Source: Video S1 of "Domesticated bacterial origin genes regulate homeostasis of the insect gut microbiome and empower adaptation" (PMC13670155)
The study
The authors examine genes in the rice leafhopper Recilia dorsalis that belong to the cholesterol-dependent cytolysin (CDC) family, otherwise known from bacteria, and compare what three of the encoded proteins (RdCDC3, RdCDC6, RdCDC9) do to membranes.

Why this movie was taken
It is a cell-free test on giant unilamellar vesicles (GUVs), with no living cells. Three panels, left to right: vesicles given RdCDC3, RdCDC6 or RdCDC9 (400 nM in the matching figure). Green is rhodamine-PE, a lipid label in the vesicle membrane; this colour is used in the figure for GUVs containing 10% cholesterol, so that is probably the composition here. Magenta is FITC-dextran (10 kDa), a dye in the surrounding solution that cannot cross an intact membrane. Confocal time-lapse, 34 frames. The printed clock (mm:ss) runs from -02:30 to 15:00: three images 30 s apart, a 60 s pause while protein is added, then 15 min of recording. A box marks one vesicle per panel. Scale bar 10 µm.

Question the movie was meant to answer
Does the outside dye enter the vesicles or do the vesicles change after each protein is added, how soon, and does this differ between the proteins?

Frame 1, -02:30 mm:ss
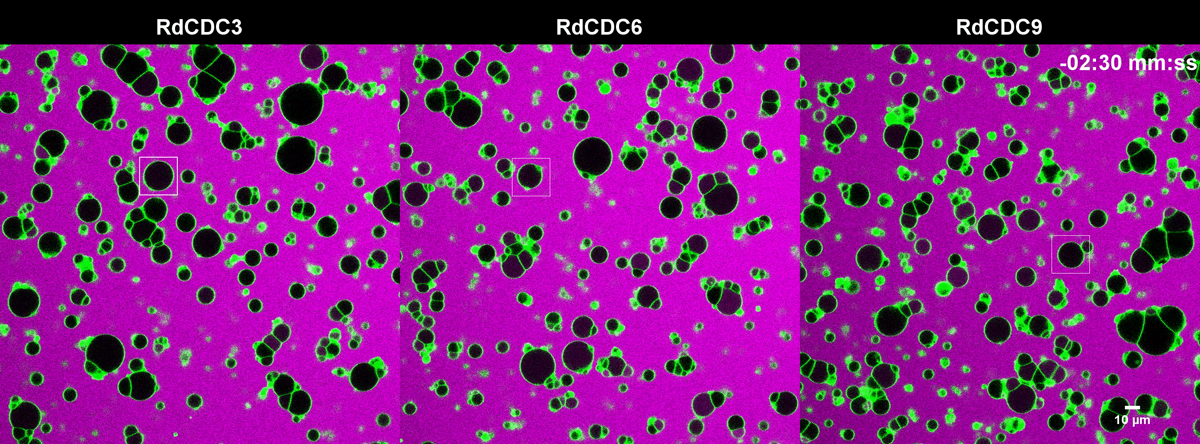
Each giant vesicle is a cell-free stand-in for a cell membrane: a closed lipid bilayer, probably containing 10% cholesterol, with no cytoskeleton, repair machinery or metabolism. Lipids diffuse within the bilayer, but a 10 kDa dextran cannot cross it, so the lumen stays free of dye unless the membrane is breached. Bacterial CDCs typically bind cholesterol-rich membranes, assemble into rings or arcs and insert a β-barrel pore roughly 25-30 nm wide, ample for this dextran, which is only a few nanometres across. The experiment asks whether the leafhopper proteins do likewise. Gradual filling of an intact vesicle would suggest pores; bursting, shrinkage or clumping would point to broader membrane disruption.

No protein has been added yet, and all three boxed lumens are dark inside continuous rhodamine-PE rims while FITC-dextran fills the solution. The three samples do not start equally tight, however. Almost every RdCDC3-sample lumen is near black, but about half of those in the RdCDC6 sample and about a third in the RdCDC9 sample already hold more than 15% of the outside dye signal, perhaps from earlier leakage or out-of-focus dye. Many vesicles already adhere in clusters with flat shared walls or carry small lipid-rich attachments, so such clusters cannot later be credited to the proteins. Outside dye looks dimmer in the RdCDC9 sample, so each lumen is best judged against its own surroundings and its own starting level.

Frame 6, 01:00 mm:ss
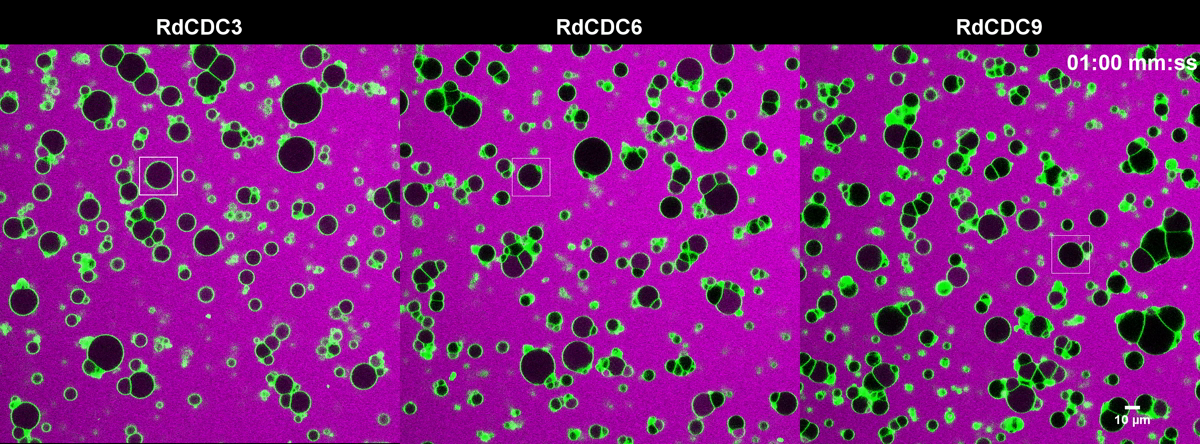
RdCDC3 appears to be breaching membranes already, within about a minute of the first image after protein addition. Many lumens in its sample, including the boxed one, have gone from nearly black to faintly dye-filled, although the surrounding FITC-dextran has become dimmer. Their rhodamine-PE rims stay continuous and round, so the dye is seeping into standing vesicles, which fits a few newly opened pores better than rupture. Several small vesicles look fuller, as expected if a given leak fills a smaller volume sooner. Some RdCDC3 clusters have also loosened, with neighbours rounding apart; bound protein might weaken adhesion, but flow during addition could do the same.

The RdCDC6 and RdCDC9 membranes still exclude dextran. The faintly lit RdCDC6 lumens were lit before addition and have not brightened, so they are not evidence of pore formation. The outside dye in the RdCDC3 and RdCDC6 samples dropped abruptly across the addition pause, probably through dilution rather than uptake.

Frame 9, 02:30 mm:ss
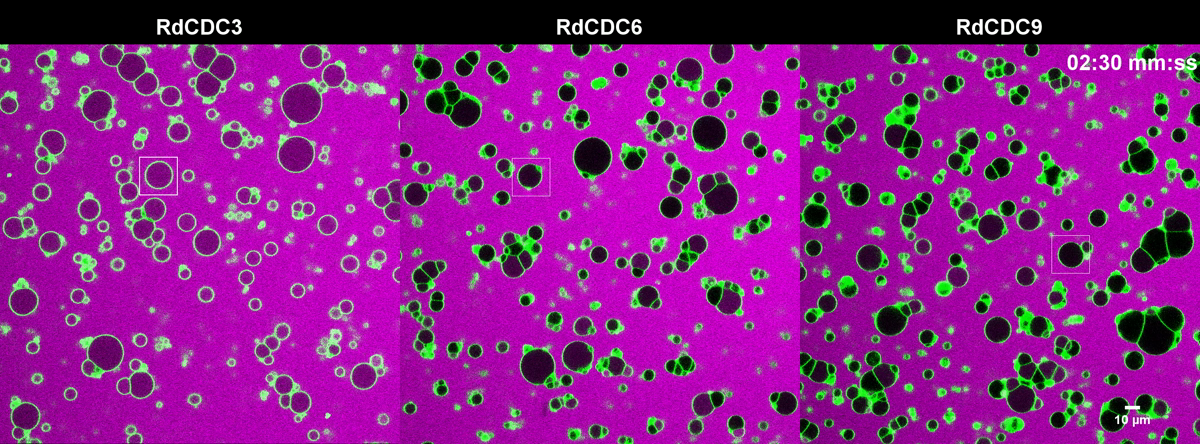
RdCDC3 keeps its vesicles leaky, and FITC-dextran is now flowing steadily down its gradient into them. The boxed lumen climbs from about a third to nearly three quarters of the outside signal over these 90 s, and nearly all its neighbours follow, while the outside dye changes only slightly, so dilution cannot explain the change. Large vesicles still lag behind small ones, as expected if pore density is similar, because volume grows faster than membrane area. Rhodamine-PE rims remain round, unbroken and almost unchanged in diameter, which fits stable pores rather than bursting or dissolution of the bilayer. Such graded filling over minutes could need only around ten full-sized CDC pores per medium vesicle, or more numerous smaller ones; this is a rough estimate.

Several RdCDC3 clusters go on loosening as they fill: neighbours that were pressed into polygons round up and keep only small contacts, although some chains retain flat shared walls. Flow at the moment of addition cannot easily explain a change that continues for minutes and spares clusters in the other two samples. Leakage may be equalising osmotic differences or changing membrane tension, or bound protein may weaken adhesion.

RdCDC6 and RdCDC9 vesicles, including the boxed ones, show no general filling. One medium RdCDC6 vesicle is the exception: at 02:30 it has shrunk a little and its lumen has paled, so its membrane is failing.

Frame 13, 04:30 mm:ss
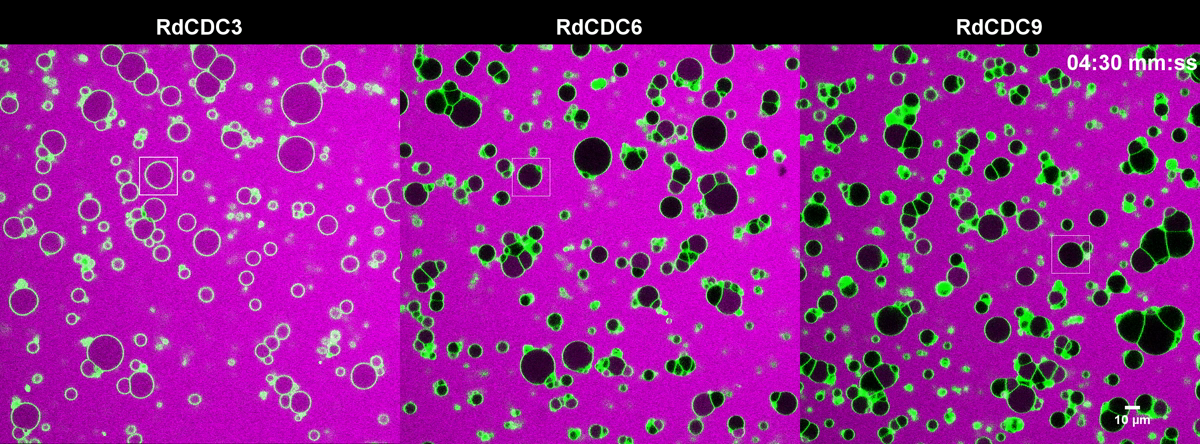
The pores RdCDC3 has opened appear to stay open, so its vesicles keep equilibrating with the outside. FITC-dextran in the boxed lumen has reached about 90% of the surrounding level, and many smaller vesicles are now hard to tell from the solution except by their rhodamine-PE rims. The largest lumens, near 80%, are still clearly behind. As each lumen fills, the gradient driving diffusion shrinks, so the last part of filling should be slow even if no pore closes.

Size does not explain everything: some clustered vesicles look darker than the similarly sized boxed one. Flat contacts may leave less membrane exposed to protein and dye, or pore number may simply vary by chance. The rims remain round, again favouring pores over bursting, though the smallest vesicles are starting to show slightly smaller cross-sections.

Most RdCDC6 and RdCDC9 vesicles, including the boxed ones, still show little or no filling. The failing RdCDC6 vesicle, however, has been lost: it becomes a fuzzy patch at 03:00 and is gone by 03:30, leaving only the small body that had been attached to it. It had held some dye before addition, so it may simply have been fragile, and a single loss cannot be pinned on the protein. Either protein could also bind the bilayer, or form pores too narrow for this dextran, without being detected here.

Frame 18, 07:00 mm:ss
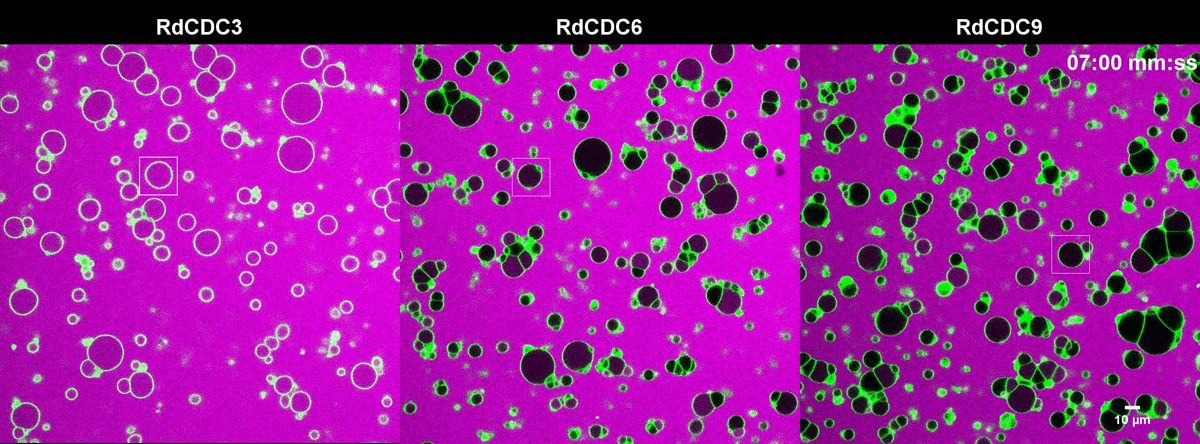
RdCDC3-treated vesicles are nearing equilibrium, and the slower ones are now catching up. FITC-dextran in the boxed lumen is almost level with the solution, so little gradient remains to drive further entry. The largest vesicles and the darker clustered ones still have a gradient and keep brightening gradually, though they remain slightly behind. The laggards were therefore permeabilised but slow, not sealed. Their continued filling argues against a brief leak that healed soon after protein addition, and fits pores that persist for minutes, although repeated short openings would look similar.

The RdCDC3 bilayers are not entirely unaltered. Small vesicles now show cross-sections clearly smaller than at 00:30, while large ones have hardly changed; the vesicles may be losing membrane, or drifting relative to the focal plane as their contents exchange with the solution.

RdCDC6 vesicles are beginning to brighten very slowly. The boxed lumen goes from about 0.19 of the outside level at 00:00 to 0.25, and many neighbours gain a similar amount after the outside dye has levelled off. RdCDC9 lumens rise even less, the boxed one by only about 0.02. Because RdCDC9 vesicles stay nearly closed under the same kind of repeated imaging, illumination or time alone is an unlikely cause of the RdCDC3 leakage.

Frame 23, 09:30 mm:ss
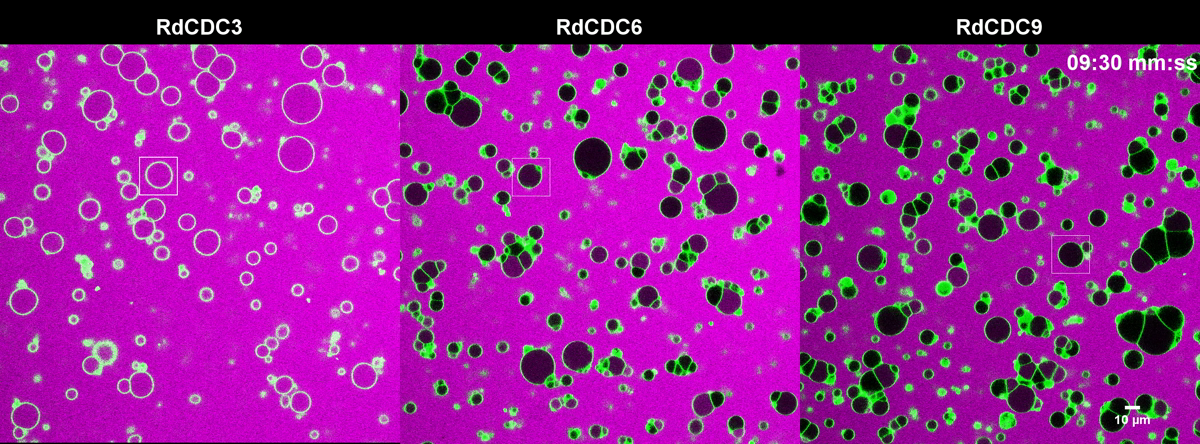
RdCDC3-treated vesicles have practically equilibrated: FITC-dextran in the boxed lumen and most others is now hard to tell from the solution, and the largest lumens have almost closed their remaining gap. With little gradient left, the signal can no longer show whether pores stay open.

One large RdCDC3 vesicle, touching smaller neighbours, did not keep its size. After standing as a thin, round shell for minutes it began to contract at about 08:00, and over the next 90 s its radius fell from about 12 to 7 µm while its rhodamine-PE rim became thick and fuzzy. The ring stayed closed throughout, so the bilayer probably lost volume through its openings and piled up excess membrane, rather than tearing apart. A shift out of the focal plane could thicken the rim too, but the neighbour attached to it was drawn inward as it shrank, which favours true contraction. A single case cannot be pinned on RdCDC3. The other RdCDC3 vesicles also show smaller sections, by roughly a tenth or more, a milder and slower change.

RdCDC6 vesicles keep their shape but go on admitting dextran slowly: the boxed lumen now holds about a quarter of the outside signal. RdCDC9 lumens change less and mostly stay dark.

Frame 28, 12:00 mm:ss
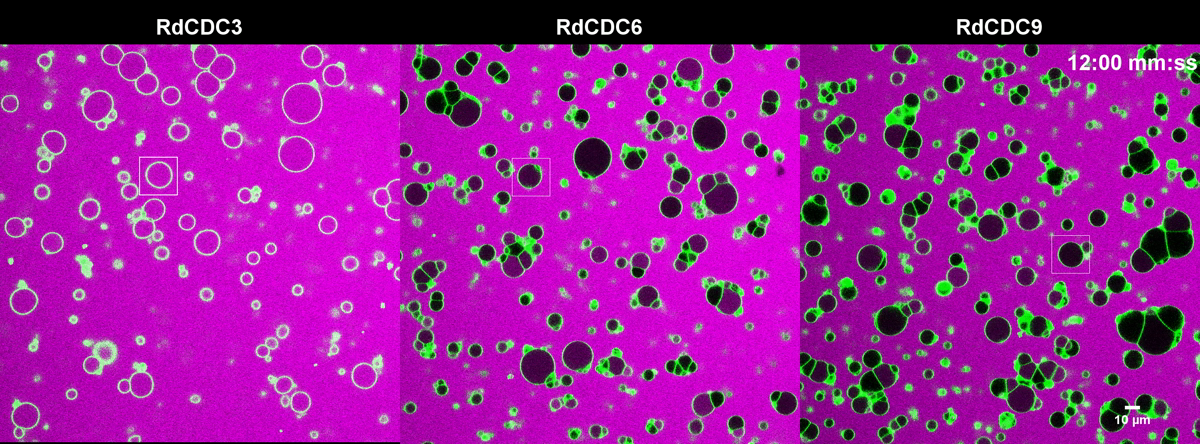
RdCDC3-treated vesicles have reached a plateau. FITC-dextran in the boxed and neighbouring lumens matches the solution, and even the largest show almost no remaining deficit, so no measurable net influx is left. Their rhodamine-PE rims persist as round shells: permeabilised bilayers can outlast equilibration by minutes. Their cross-sections keep shrinking, though, most in the smallest vesicles, some of which now look like fuzzy spots. That could be gradual loss of membrane or a shift out of the focal plane. The contracted vesicle keeps its small, thick rim without re-expanding or breaking up, which suggests a lasting rearrangement. No other large vesicle clearly follows it, so such rapid collapse looks rare.

RdCDC6 vesicles are leaky, but slowly. The boxed lumen has risen to about 0.30 of the outside signal, from 0.19 at 00:00, a rate of roughly one-fortieth of that in the boxed RdCDC3 vesicle, and the initially faint lumens are brighter as well. Few or short-lived pores, or slow assembly on this membrane, would give such a trickle; vesicles that already leaked beforehand may add to it. A second RdCDC6 vesicle, a small one, fills and shrinks at 10:30 and is gone by 11:00. RdCDC9 lumens drift up about half as much. RdCDC9 may fail to bind, insert or assemble here, or may need another lipid or cofactor; the dye cannot distinguish these possibilities.

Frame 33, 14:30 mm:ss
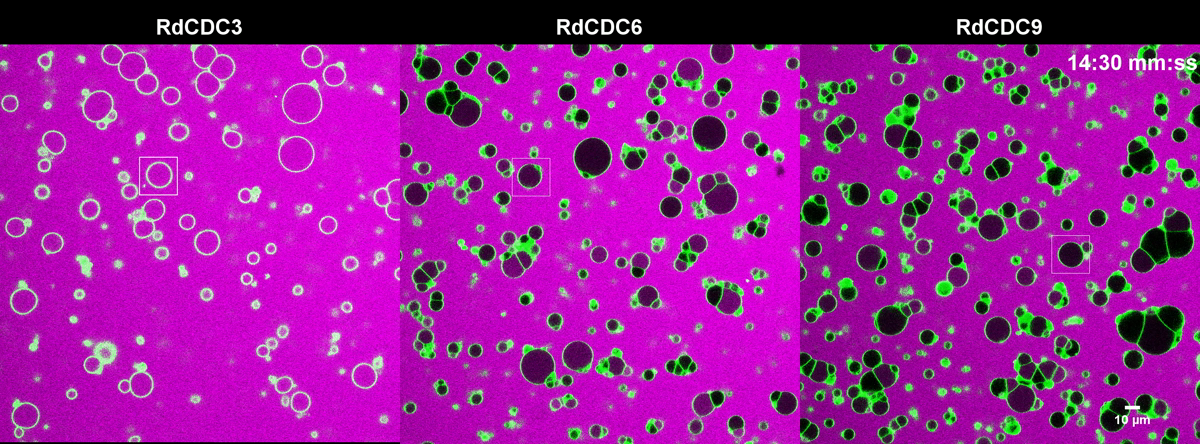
RdCDC3-treated vesicles remain equilibrated: FITC-dextran in the boxed lumen and in the largest vesicles matches the solution, while rhodamine-PE still outlines round shells. Those shells are not of constant size: medium vesicles now show radii roughly a tenth smaller than at 00:30, and many small ones have dwindled to fuzzy spots. RdCDC3 at this dose therefore perforates the bilayer without quickly dissolving it, and may slowly strip or crumple membrane as well, although vesicles leaving the focal plane would look similar. Bacterial listeriolysin O likewise lets in dextrans and removes many giant vesicles (PMC4841516). The openings are wider than the roughly 4-5 nm dextran, but their true diameter, and whether they are ring-shaped CDC pores, cannot be read from this dye.

In the RdCDC6 sample one well-sealed vesicle in the middle of a cluster collapses between 12:00 and 12:30. Its lumen vanishes into a dense lipid mass, and its neighbours round into the space without filling. Elsewhere RdCDC6 lumens, the boxed one included, continue their slow filling and now average about a third of the outside signal. RdCDC9 lumens stay mostly dark and their clusters keep their flat shared walls, so sharing a family fold is evidently not enough for strong dextran permeability under these conditions. Whether RdCDC3 needs cholesterol is untested here; that would take vesicles differing only in cholesterol content.

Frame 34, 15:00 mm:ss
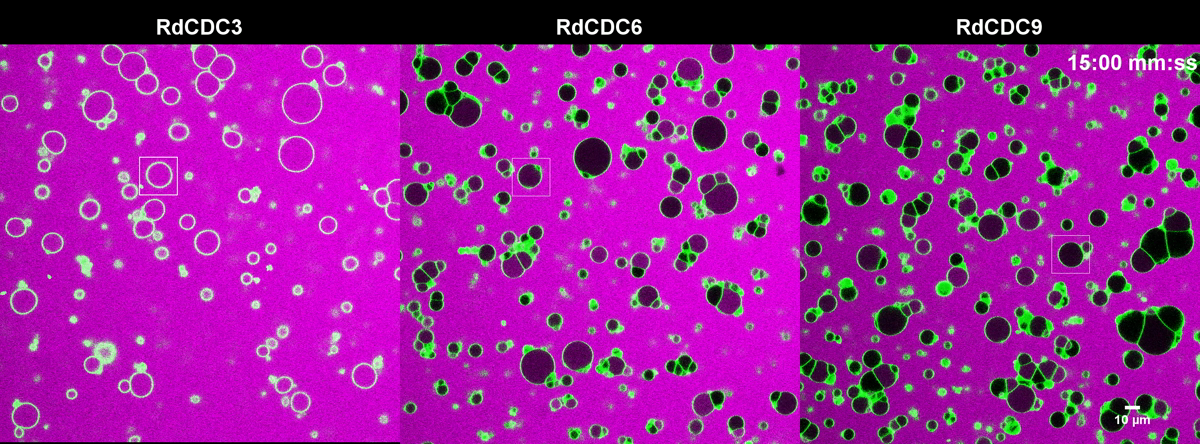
The three samples end much as they stood 30 s earlier. RdCDC3 vesicles remain equilibrated with FITC-dextran inside round rhodamine-PE shells. The boxed RdCDC6 lumen finishes partly filled, at about a third of the outside signal, and the boxed RdCDC9 lumen lower, at under a fifth.

The clearest rearrangement is in the RdCDC6 sample, where a small pair of lipid-rich bodies that had just appeared beside a medium vesicle now lines up with the lump on its side, forming a short chain. These bodies probably drifted in by Brownian motion and stuck, as lipid surfaces in this sample already did before any protein was added. They could instead have been tethered out of focus and swung into view. The vesicle keeps its size and dark lumen, so the contact caused no detectable leak or fusion with its membrane. One such contact is no evidence of RdCDC6 activity; that would take more docking than in protein-free controls.

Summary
Giant vesicles are bare lipid bilayers, so FITC-dextran stays outside unless a protein breaches the membrane. Before addition (-02:30) the boxed lumens were dark, but many RdCDC6 and some RdCDC9 lumens already held a little dye. RdCDC3 made its vesicles leaky within 30-60 s of the first image after addition. At 02:30 most lumens were about three quarters filled, by 07:00 the boxed one was almost level with the solution, and by 12:00 dextran had equilibrated almost everywhere. Most rims stayed round, so dye probably diffused in through lasting openings, although repeated brief ones would look similar. RdCDC3 vesicles also showed gradually smaller sections, and one large vesicle contracted between 08:00 and 09:30. RdCDC6 vesicles filled far more slowly, to a median of about a third of the outside level by 15:00, and at least three of them collapsed or vanished. RdCDC9 vesicles mostly stayed closed. Family membership alone therefore does not confer strong dextran permeability under these conditions.

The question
The movie answers clearly for RdCDC3: dye enters within about a minute of the first image after addition, and filling is nearly complete by 7-12 min. For RdCDC6 the answer is a weak, slow leak, with the boxed lumen rising from about 0.19 to 0.32 of the outside signal. RdCDC9 shows about half that rise, close to the detection limit. Comparing -02:30, 02:30, 07:00 and 15:00 shows this best. Vesicle change is answered partly: RdCDC3 clusters loosen, sections shrink and one large vesicle contracts (intact at 07:00, small at 12:00), while most RdCDC6 and RdCDC9 vesicles keep their size. No protein-free sample is shown, and the uneven starting leakiness weakens the RdCDC6 comparison. The movie cannot reveal pore structure, cholesterol dependence, or whether RdCDC9 binds or forms narrower pores.

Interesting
1. RdCDC6 is not inert. In this movie alone its slow filling could partly reflect vesicles that were leaky beforehand, because RdCDC9 vesicles with the same starting dye rise almost as much. A companion recording from the same study (Video S2) is cleaner: with 10% cholesterol and lumens starting near 0.02, RdCDC6 vesicles reach about 0.22 by 15:00 and RdCDC9 about 0.05; without cholesterol all three proteins stay at or below 0.05; and with 20% cholesterol RdCDC6 fills vesicles within minutes. Confidence in a weak RdCDC6 leak is fairly high. Dose series and protein-free controls would test it.

2. RdCDC3 filling is slower in larger vesicles, and its clusters round up over the same minutes, while RdCDC6 and RdCDC9 clusters keep their flat walls. Several pores per vesicle, and relief of osmotic stress or altered tension, could explain both. I am confident of the observations, less of the cause. Fitting rate against radius across dextran sizes, with pore-dead RdCDC3 and tension measurements, would help.

3. RdCDC3 sections shrink throughout, to about 78% of their starting radius at the median, and one large vesicle collapses far faster. The same shrinkage appears in the companion 10% cholesterol recording, so focus drift of one sample is an unlikely cause. Membrane loss is possible, as reported for listeriolysin O (PMC4841516), but leaky vesicles could also shift relative to the focal plane. Three-dimensional imaging of many isolated vesicles, with and without protein, would decide.

